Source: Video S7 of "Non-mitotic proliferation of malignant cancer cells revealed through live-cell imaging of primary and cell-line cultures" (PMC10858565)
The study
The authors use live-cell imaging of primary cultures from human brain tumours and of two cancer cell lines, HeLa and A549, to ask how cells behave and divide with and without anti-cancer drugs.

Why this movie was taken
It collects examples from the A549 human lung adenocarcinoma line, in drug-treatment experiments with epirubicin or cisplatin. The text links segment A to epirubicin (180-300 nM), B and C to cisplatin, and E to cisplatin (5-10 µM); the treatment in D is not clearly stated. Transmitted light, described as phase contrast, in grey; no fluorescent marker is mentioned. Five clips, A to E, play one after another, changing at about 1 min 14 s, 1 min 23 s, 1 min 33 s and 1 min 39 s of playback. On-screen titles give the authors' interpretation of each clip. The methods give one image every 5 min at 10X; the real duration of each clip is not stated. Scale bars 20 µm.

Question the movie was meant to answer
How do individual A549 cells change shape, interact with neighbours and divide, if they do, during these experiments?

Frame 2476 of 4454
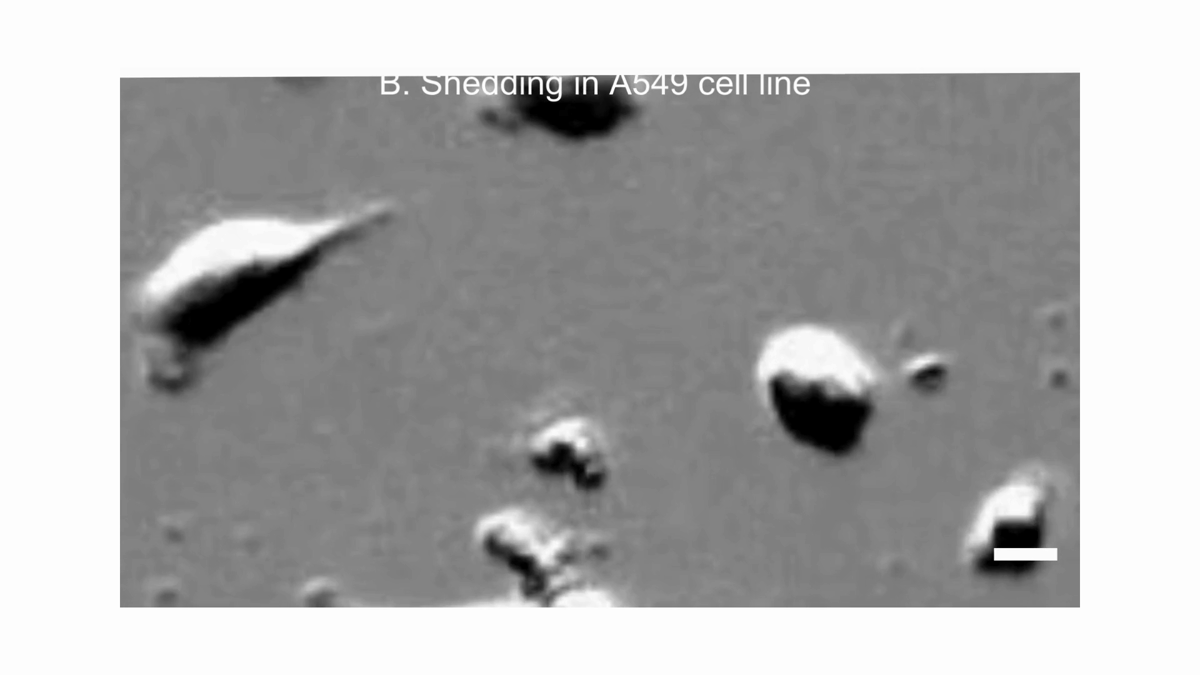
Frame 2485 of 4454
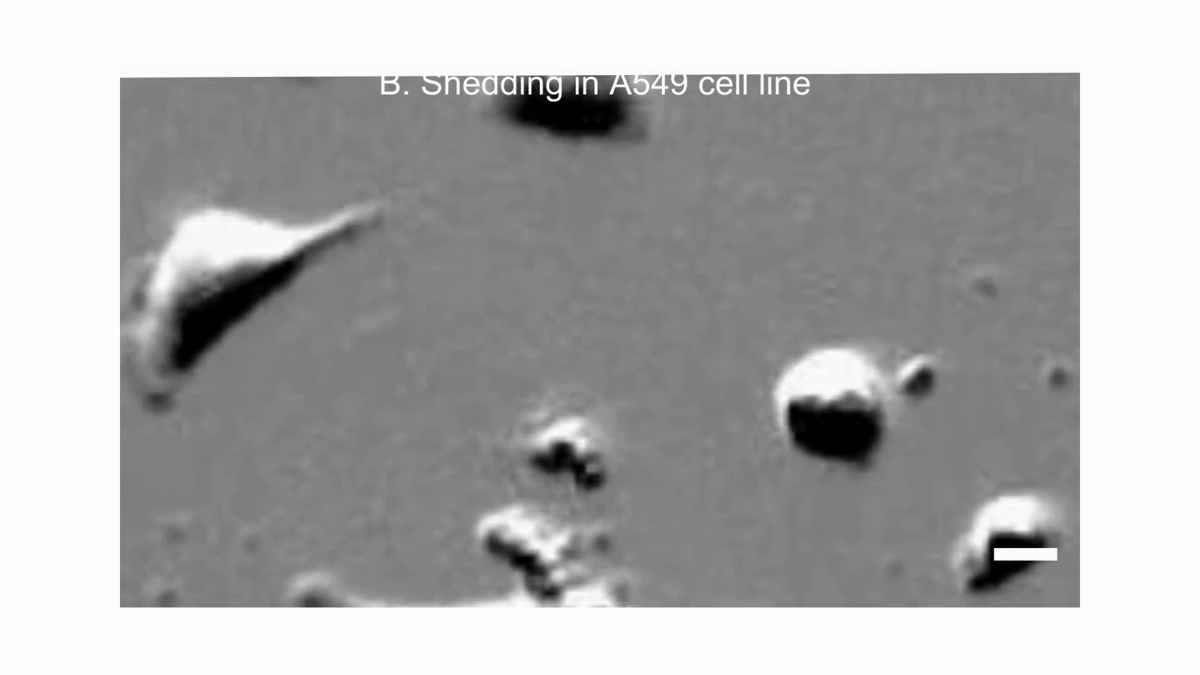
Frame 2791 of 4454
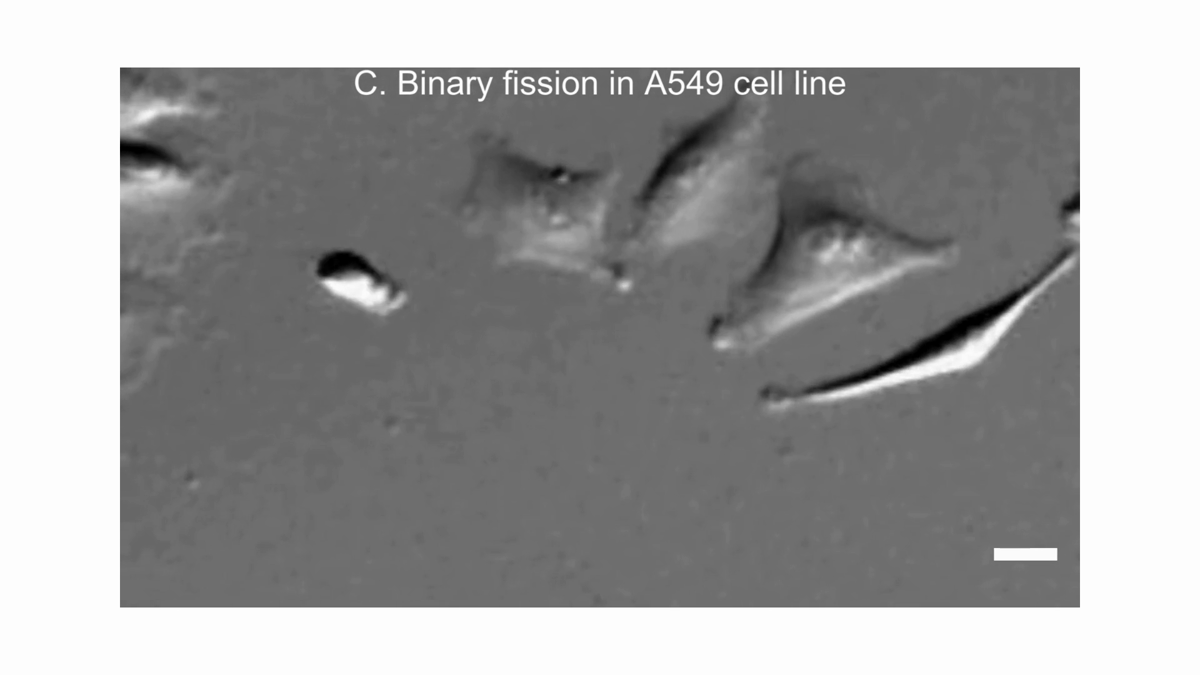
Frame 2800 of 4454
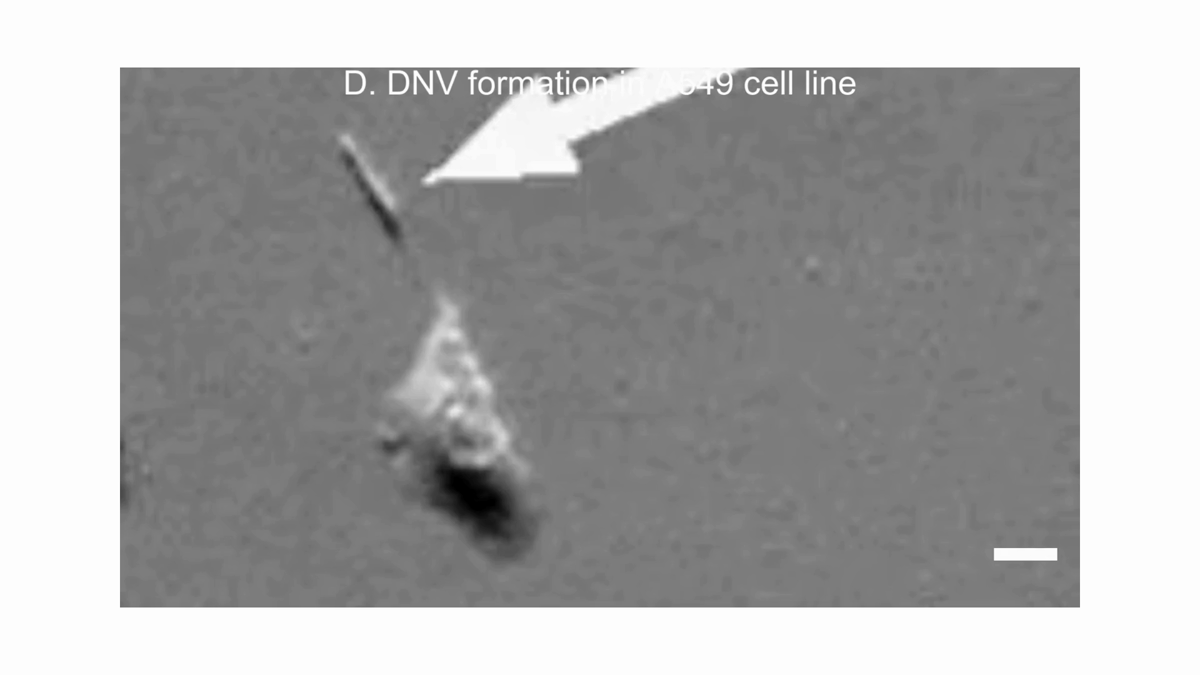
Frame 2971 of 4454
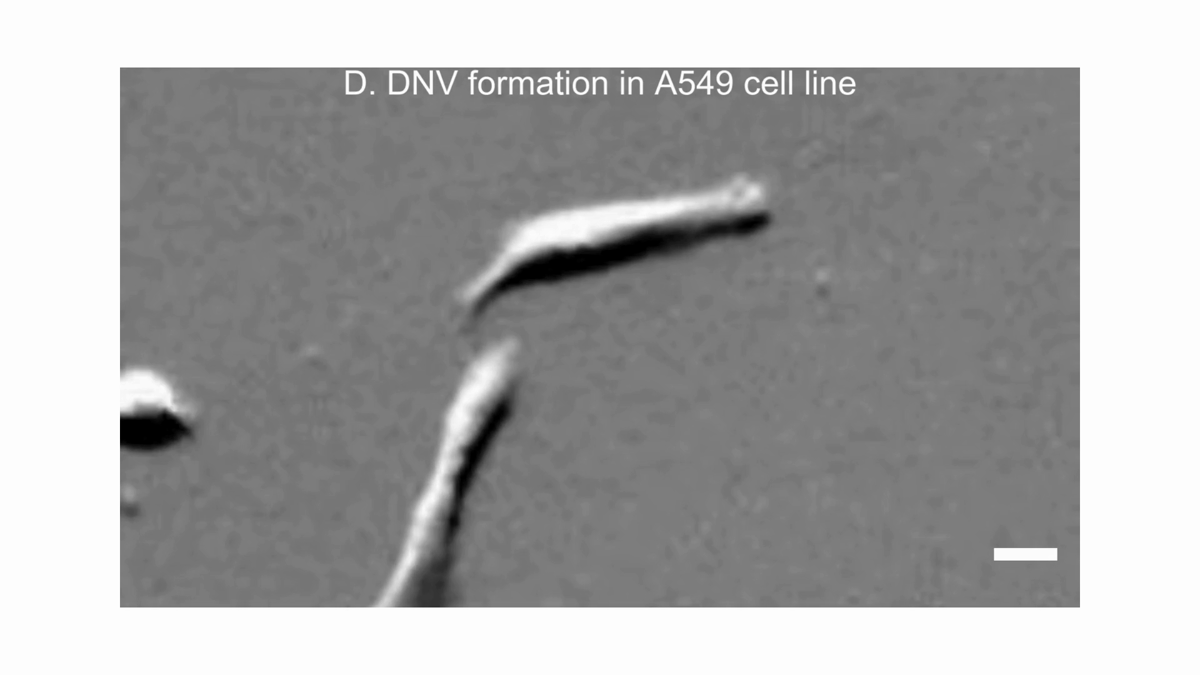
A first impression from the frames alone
One continuous cell is drawn into two motile pieces without rounding, beside a cell that divides conventionally. Seen: a broad arm ends in a ruffled body that crawls off. The link thins to a strand of about 150 µm and parts after the other piece has released its side arm. The departed piece later crawls, reverses and becomes compact, so it keeps working motility machinery. A neighbour in the same field rounds and gives two spreading cells. Inference: opposed traction splits a binucleate or incompletely divided cell (traction-driven cytofission), or a cell sheds a large cytoplast. The neighbour is an internal comparison showing that ordinary division is possible in this dish. A hidden boundary at the start is not excluded.

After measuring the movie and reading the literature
Lung cancer cell pulled apart without rounding up
One drug-treated lung cancer cell stretches into a thread about 150 micrometres long and breaks into a large and a small moving piece without rounding up, next to a cell that divides normally, but nothing shows that the small piece has a nucleus, and the authors already present this clip as "binary fission".

The tests that would decide this finding cannot be run on the files: there is no nuclear or membrane label, no footage before or after the clip, and no untreated A549 movie. What follows rests on 1 event in 1 clip.

In this clip a cisplatin-treated A549 cell comes apart without rounding. At the start it is one three-pointed cell with a broad, ruffling arm and no visible line across it. The arm's end thickens into a body that crawls left, while the rest stays anchored by two points. The link narrows, almost vanishes at 2585-2601, is refilled by a blunt front advancing from the right, then thins into a straight strand of about 150-160 µm. The right part lets go of its lower point between 2681 and 2697, and the strand is broken by 2713. The small piece travels about 48 µm to a cell at the left edge, comes back about 52 µm, and ends compact. The neighbour above rounds and cleaves within two decoded frames, so rounding is visible when it happens. The first reader's description holds.

Its meaning does not follow. Rough size from the relief image gives the left piece 27-35% of the total. The method is weak: the splitting cell's total drifts from 796 to 927 units, and the dividing neighbour changes from 513 to 811. I claim only that the split is unequal. No nucleus can be seen in the departing arm, whereas the granular centre remains in the other part. In the authors' own Hoechst example the nucleus stays with the parent, and they call the similar clip B shedding. A large cytoplast is therefore my first choice, at about even odds. The piece is, however, much larger than the Hoechst example and could hide a nucleus. Movement does not settle it, because anucleate fragments can move (established knowledge). The blunt front could also mean two bodies sharing a tether. That opposed traction breaks the link is inferred from shape, not measured.

Tension breaking of a retained bridge, cytofission, is known in human fibroblasts after failed abscission; no earlier mitosis or midbody is recorded here. Of three other movies opened, one contains a similar split, in one of its three clips, and that cell starts two-lobed; a second clip there looks like mitosis with poor rounding.

The paper already presents this event as Video S7C binary fission, without nuclear label, count or outcome. Nothing new is found in the biology. The useful result is a caution: the event is real and reported, and its label as cell division is unproven.

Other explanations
1. Traction cytofission of a binucleate or late-abscission cell (about 30%). For: unequal but substantial pieces; cisplatin cultures contain abnormal divisions; bridge rupture by tension is established in human fibroblasts. Against: no second nucleus, midbody or earlier mitosis is seen, and the arm is broad at the start, not a narrow bridge. 2. Two separate cells overlapping or joined at the start (about 15%). For: a blunt front on the right arm advances along the strand at 2601-2633, as if two bodies shared a tether. Against: no boundary is visible in the arm at 2489-2529, though at 10X a thin one could be missed. 3. True amitotic binary fission with nuclear division (about 3%). Nothing in the images shows nuclear division. 4. Editing or imaging artefact (about 2%). The clip is continuous and the undividing neighbour is stable.

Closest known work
Nearest: PMC10858565 (opened), this very event, labelled binary fission. Next: PMC6702736 (opened, passages): human BJ fibroblasts whose abscission failed in suspension separate by cytofission, tension breaking a septin-stabilised bridge 5-6 h after re-adhesion. Same: adhesion-driven separation of connected bodies without a new mitosis. Differs: known daughters with a narrow bridge, labelled nuclei and septin, different cell type, no drug. PMC11394378 (opened, passages): commentary on amitosis by nuclear budding and bursting in giant cells; not this geometry. PMC2645504 (search abstract only): model linking locomotion, cytofission and fragmentation. PMC5735089 (search abstract only): detached Dictyostelium cells fail final abscission. What is left as new: no new event, only a critical rereading of a published clip and rough measurements of it.

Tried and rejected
The first segmentation failed because the frame merged into one object; the second merged neighbouring cells at low threshold; a stricter mask gave usable areas. Playback could not be converted to hours: frames are held in Video S4B (10 file frames per image), but the main file is sampled every 8th frame. Relief integration gave a stable undividing control but went against a precise size claim: the dividing neighbour changed from 513 to 811 units through mitosis, the splitting cell's total drifted from 796 to 927, and its left share moved from 27% to 35%. The earlier statement that the cell is of whole-mother size is therefore withdrawn. A nucleus could not be resolved in the left piece by eye; this is not proof of absence, as it was not checked on a positive control of the same compact shape. Cytofission and klerokinesis searches found no paper showing this event in A549 other than the source.

